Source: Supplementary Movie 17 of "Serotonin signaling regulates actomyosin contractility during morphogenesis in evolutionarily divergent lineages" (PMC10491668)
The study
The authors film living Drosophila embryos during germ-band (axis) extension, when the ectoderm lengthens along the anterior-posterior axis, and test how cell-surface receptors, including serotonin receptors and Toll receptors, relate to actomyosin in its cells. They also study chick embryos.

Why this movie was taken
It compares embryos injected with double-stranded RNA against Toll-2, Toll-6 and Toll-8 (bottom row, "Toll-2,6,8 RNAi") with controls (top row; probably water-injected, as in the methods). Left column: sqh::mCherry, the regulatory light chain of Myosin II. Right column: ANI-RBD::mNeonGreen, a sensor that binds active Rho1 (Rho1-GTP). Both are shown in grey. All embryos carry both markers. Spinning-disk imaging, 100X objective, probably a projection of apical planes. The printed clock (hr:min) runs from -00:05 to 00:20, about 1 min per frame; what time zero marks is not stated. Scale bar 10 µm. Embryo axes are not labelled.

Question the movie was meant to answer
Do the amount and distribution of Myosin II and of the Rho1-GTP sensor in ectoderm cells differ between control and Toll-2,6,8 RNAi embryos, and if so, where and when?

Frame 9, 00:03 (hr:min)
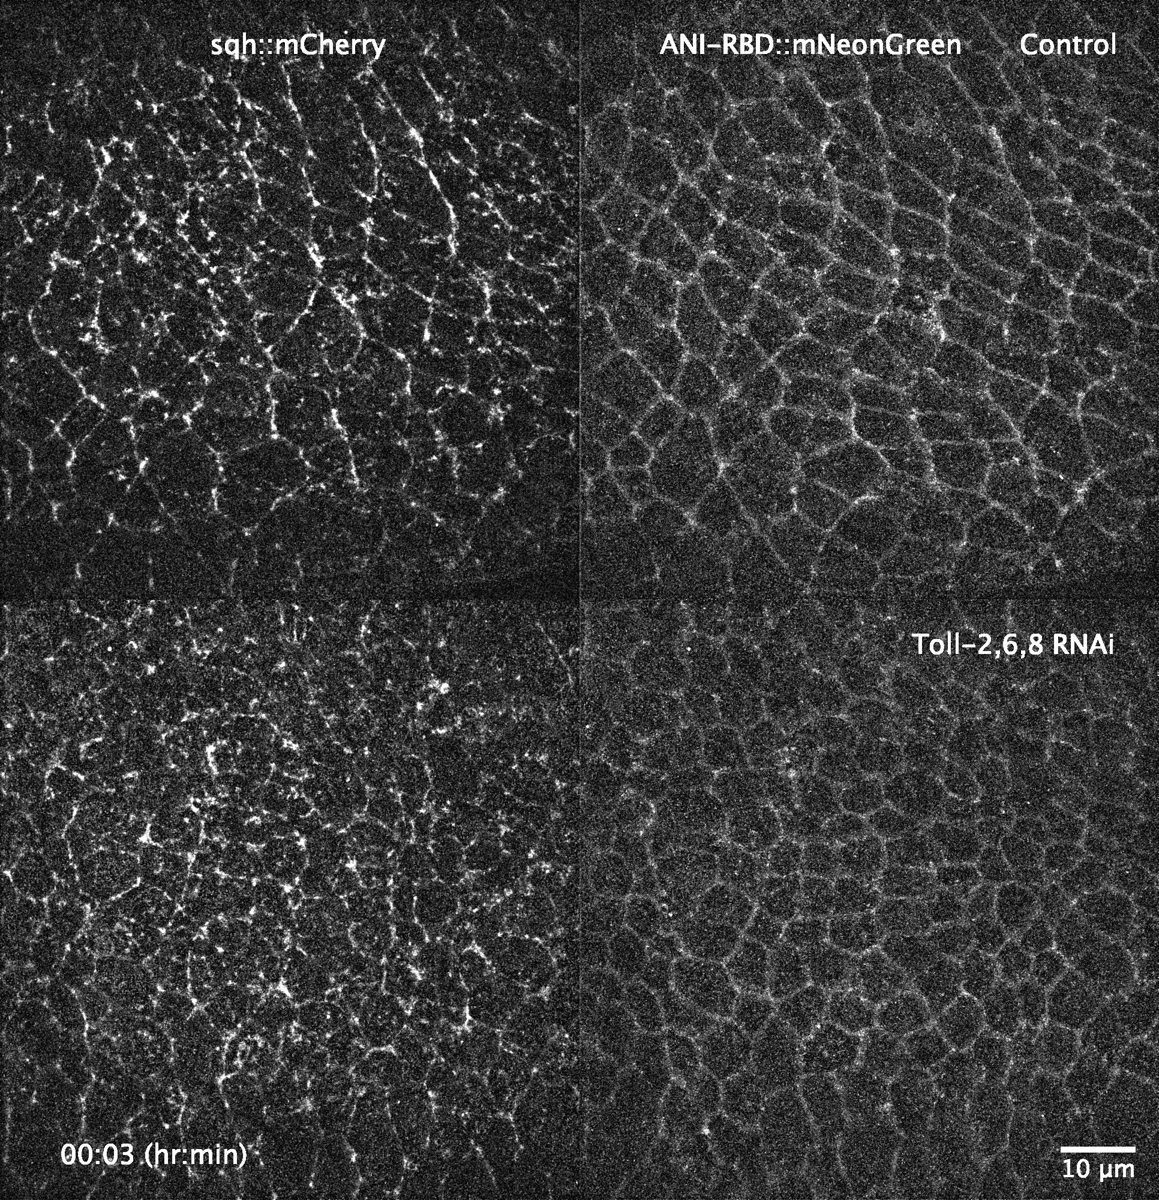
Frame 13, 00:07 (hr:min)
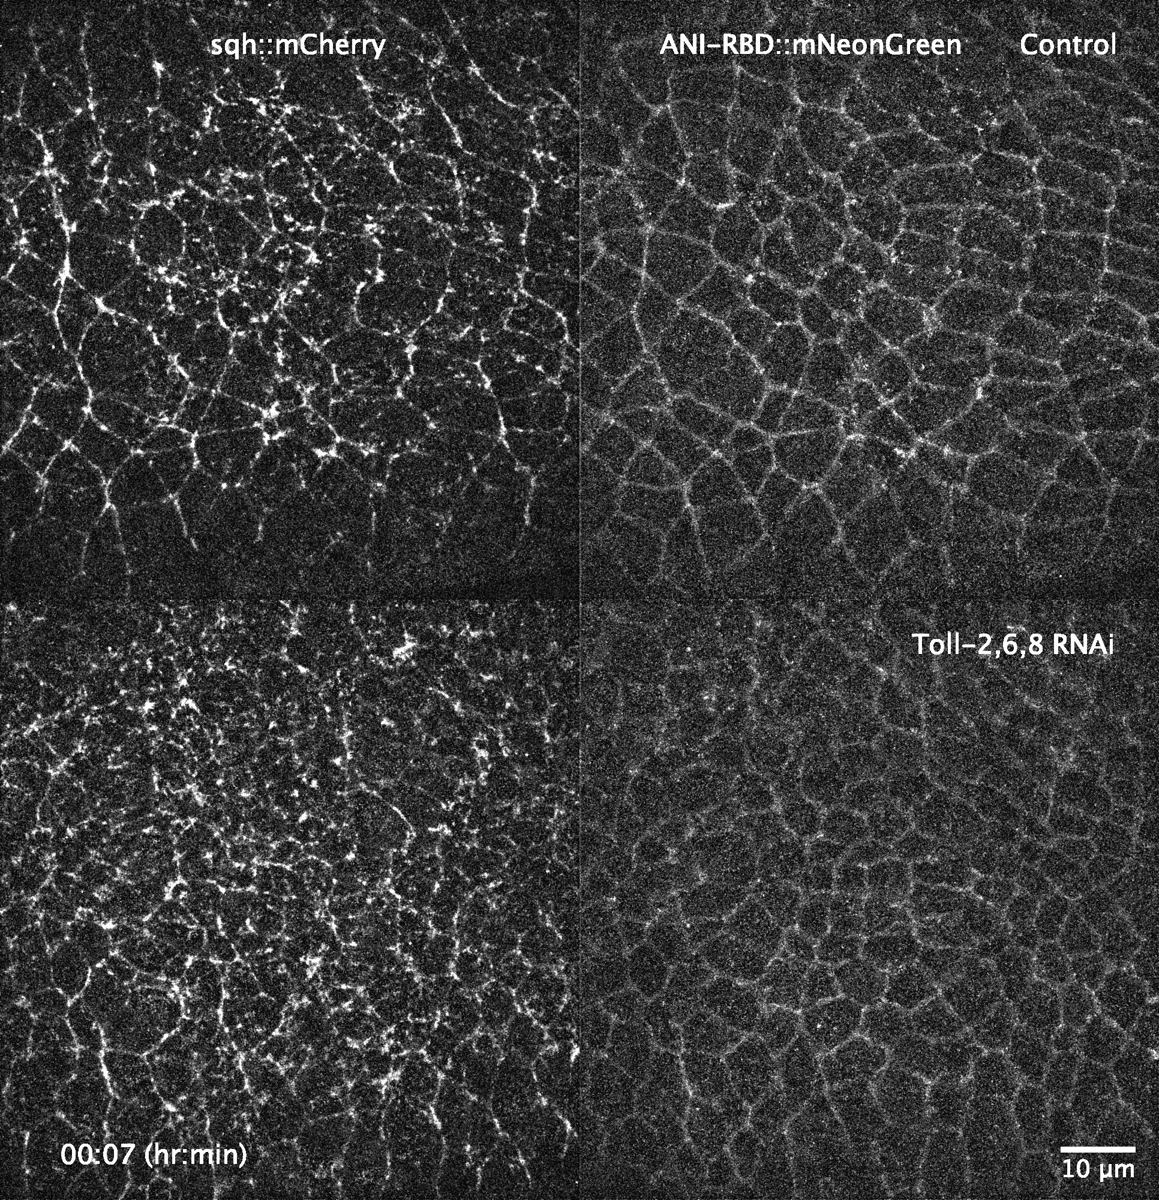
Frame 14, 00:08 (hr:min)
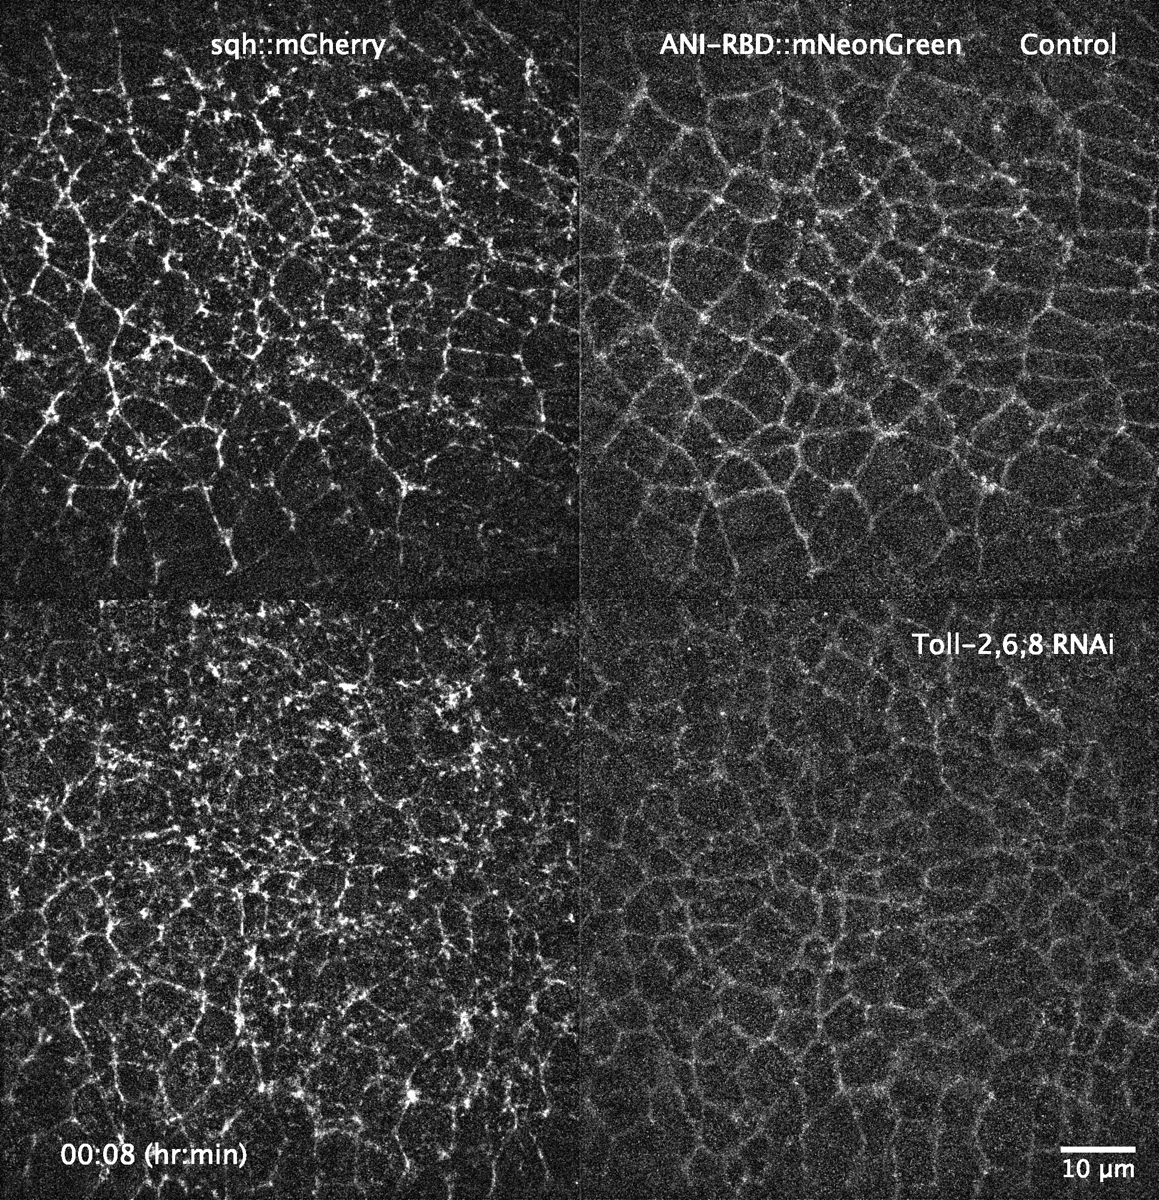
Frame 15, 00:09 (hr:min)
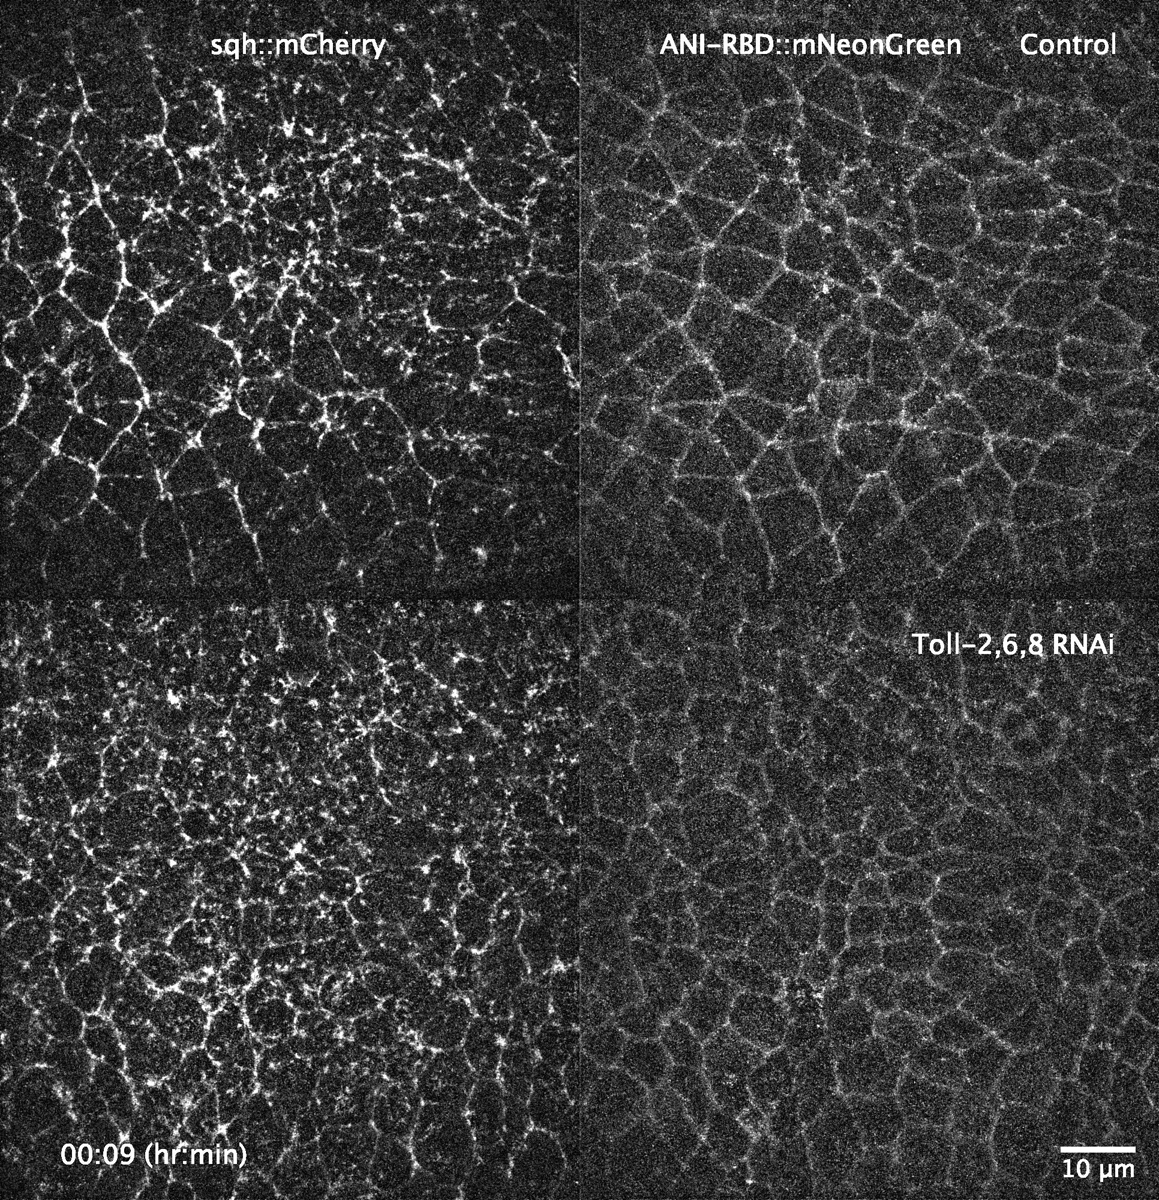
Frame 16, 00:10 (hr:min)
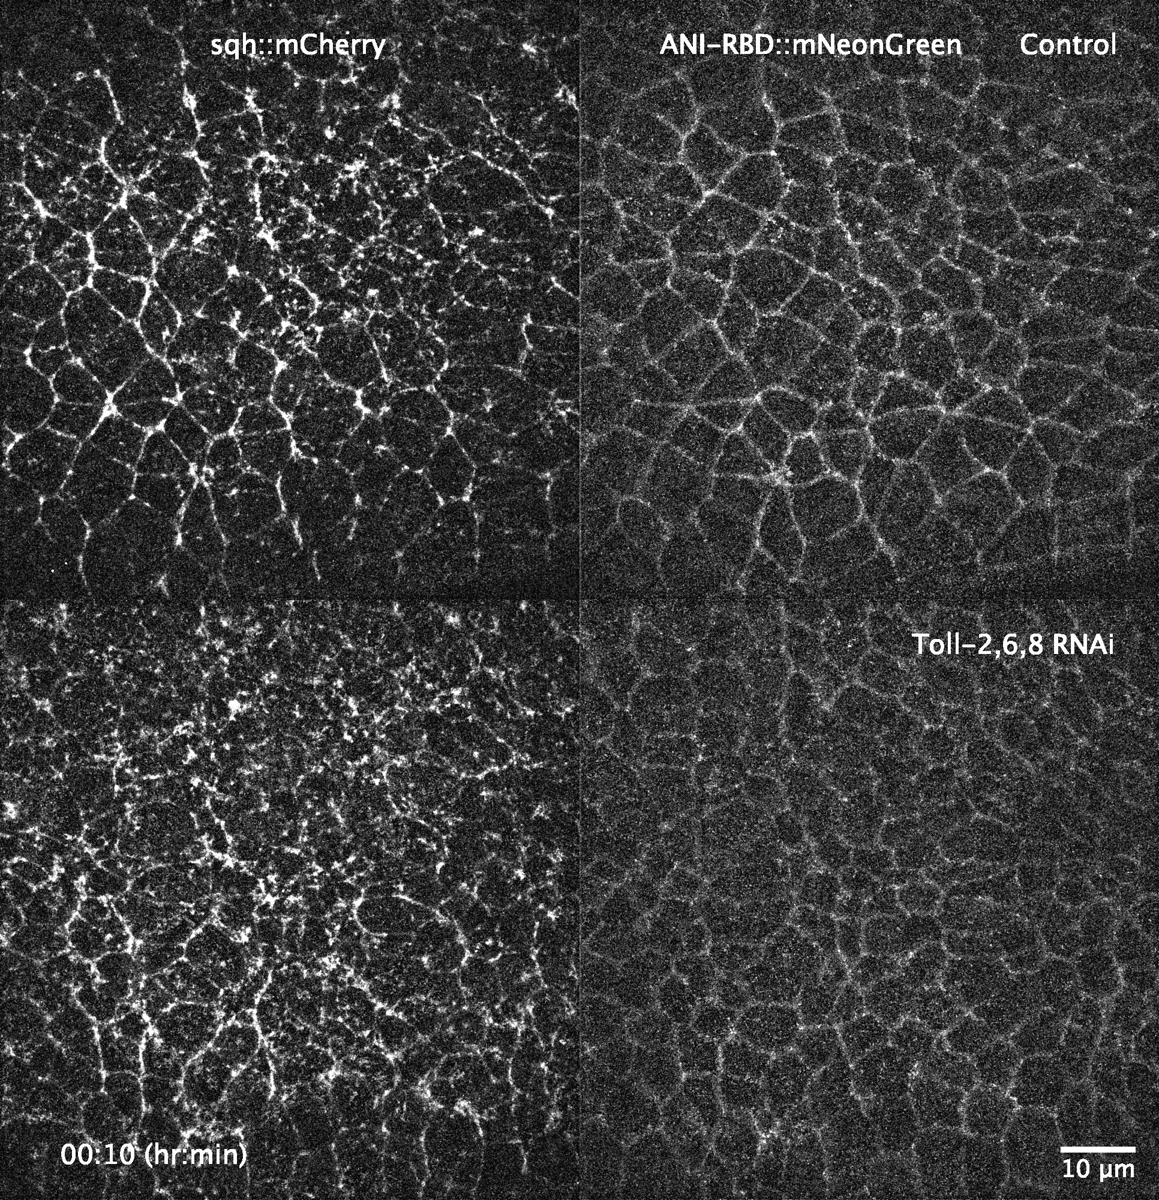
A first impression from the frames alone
Cells seem to switch from a punctate, medial-rich myosin state to a clean junctional state region by region, later in RNAi than in control. Seen: in control, from about 00:07 to 00:11, cells on one side of the field have mostly dark interiors with Sqh confined to sharp borders, while smaller neighbours on the other side keep dense medial clusters. The two states sit side by side and the difference persists to 00:20. In RNAi nearly the whole field is punctate until about 00:13; then the lower cells gradually show dark interiors and sharp Sqh outlines, clearest at 00:18-00:20, while clusters still fill the rest. The late lower RNAi region resembles control cells several minutes earlier. Inference: Toll-2,6,8 loss may delay or spatially restrict a medial-to-junctional transition rather than only weaken planar bias. This would account for the equal junctional Sqh, extra medial Sqh and late alignment under one idea. Flow can also bring already switched cells into view in control, and focus or curvature could hide medial Sqh in part of a field.

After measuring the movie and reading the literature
Fly skin myosin diverges by region, without Toll-linked delay
In the fly embryo skin, the lower part of the filmed field gradually becomes more border-dominated in myosin, mostly because borders brighten rather than because cell centres clear, and two embryos with Toll-2, -6 and -8 knocked down disagree on whether this is slower than in controls.

The reader saw cells with clean myosin borders beside cells with dotted interiors, and proposed that cells pass from dotted to clean region by region, later when Toll-2, -6 and -8 are knocked down.

The tests this needs were only partly possible. Single-cell tracking failed in this movie, z-stacks are not supplied, and the embryos could not be re-staged. I followed patches of tissue, and there is one embryo per genotype per movie.

The two looks are real. I compared medial with junctional Myosin II, taking borders from the Rho1 sensor here and from E-cadherin in Movies 2, 8 and 15. In the lower band the medial-to-junctional ratio fell between the first and last time bins in 7 of 8 embryo panels. Medial myosin itself fell there in only 2 of 8, by 4% and 12%. So cells look cleaner mainly because their borders brighten over a low medial level. Medial level is lowest in the lower band from the first bin in 8 of 8; the ratio gradient is weak early and sharper later, and absent at the end in one panel, the 5HT2A mutant.

Moving patches mostly agree. Medial myosin rose in 115 of 166 control and 118 of 175 RNAi patches of this movie, and 75 of 111 Movie 8 control patches. But it fell in 74 of 129 Movie 8 Toll patches. Junctional signal fell in those patches too, although fixed zones brightened, so drift or tracking slip is unresolved. 'No clearing' therefore holds in 3 of 4 panels. Control tissue also flows about three times faster than RNAi, and the tracked clean control region entered the field already clean.

The delay is not supported. In this movie the lower third is less clean in RNAi, but from the first frame. In Movie 8 the Toll lower band is as clean or cleaner than control at 0-15 min, and its tracked drop comes equally early. One result points the other way: among few long single-cell tracks the ratio fell in 3 of 9 control cells and 1 of 17 Toll cells, and rose in 0 and 5. Two disagreeing pairs cannot exclude a small delay. The softer RNAi top may inflate its ratio.

The source paper plots junctional Myosin II and polarity for Toll RNAi; Supplementary Fig. 10, on this very experiment, was not available. A dorsal-ventral gradient of junctional Myosin II is published (PMC9672098); what is left is the regional ratio. That our vertical axis is dorsal-ventral, and what causes the divergence, is untested.

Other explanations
1. Toll loss delays a medial-to-junctional switch. For: RNAi bottom third less clean in Movie 17; and in Movie 8 long E-cad single-cell tracks, M/J fell >0.1 in 3/9 control cells (0 rose) but 1/17 Toll cells (5 rose). Against: Movie 8 Toll bottom is as clean or cleaner than control at 0-15 min, patch tracks show Toll bottom ratio falling 0.30->0.16 in the same early window as control, and the Movie 17 offset exists at the first frame. The two RNAi embryos disagree; two pairs cannot exclude a small delay. About 10%.
2. A true early loss of medial myosin in lower cells, not Toll dependent. For: Movie 8 bottom patches in both genotypes. Against: medial rises in about two thirds of Movie 17 patches. About 18%.
3. Focus or curvature. For: maximum projection, dim bottom edge, softer Rho-sensor border contrast in the RNAi top (1.32-1.47 against 1.45-1.64 at the bottom; control 1.42-1.79), which may inflate its M/J. Against: control zones are even. Main cause about 12%; contributor likely.
4. Clipping: <=1.6% of Sqh pixels; not a cause.

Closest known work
PMC9672098 (opened, passages) is nearest: junctional Myosin II forms a dorsal-ventral gradient, high beside the ventral furrow and near absent dorsally, rising with time. Same: tissue-wide graded myosin that builds up. Differs: junctions only (it calls that pool dominant), no medial ratio, no Toll RNAi. Left as new: a medial-to-junctional ratio that diverges by region, still visible in two Toll-2,6,8 RNAi embryos. PMC10491668 (source, opened): medial and junctional levels over time, not by region; it cites refs 38-39 for separate medial and junctional Rho1 modules, which I did not open. PMC5843464 and PMC4915814: abstracts only.

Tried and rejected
Watershed on the noisy Rho sensor over-segmented; replaced by a ridge mask. Long single-cell tracks in Movie 8 are few (9 and 17) and differ in sign from the patch tracks; reported under rival 1, not relied on. Dense optical flow was checked by template tracking, with the same direction: medial up in most control patches, down in most Toll patches. My first reading, a gradient standing from the start, was dropped: the ratio gradient is weak or absent early in most panels. Repeated frames: no zero differences in either movie.

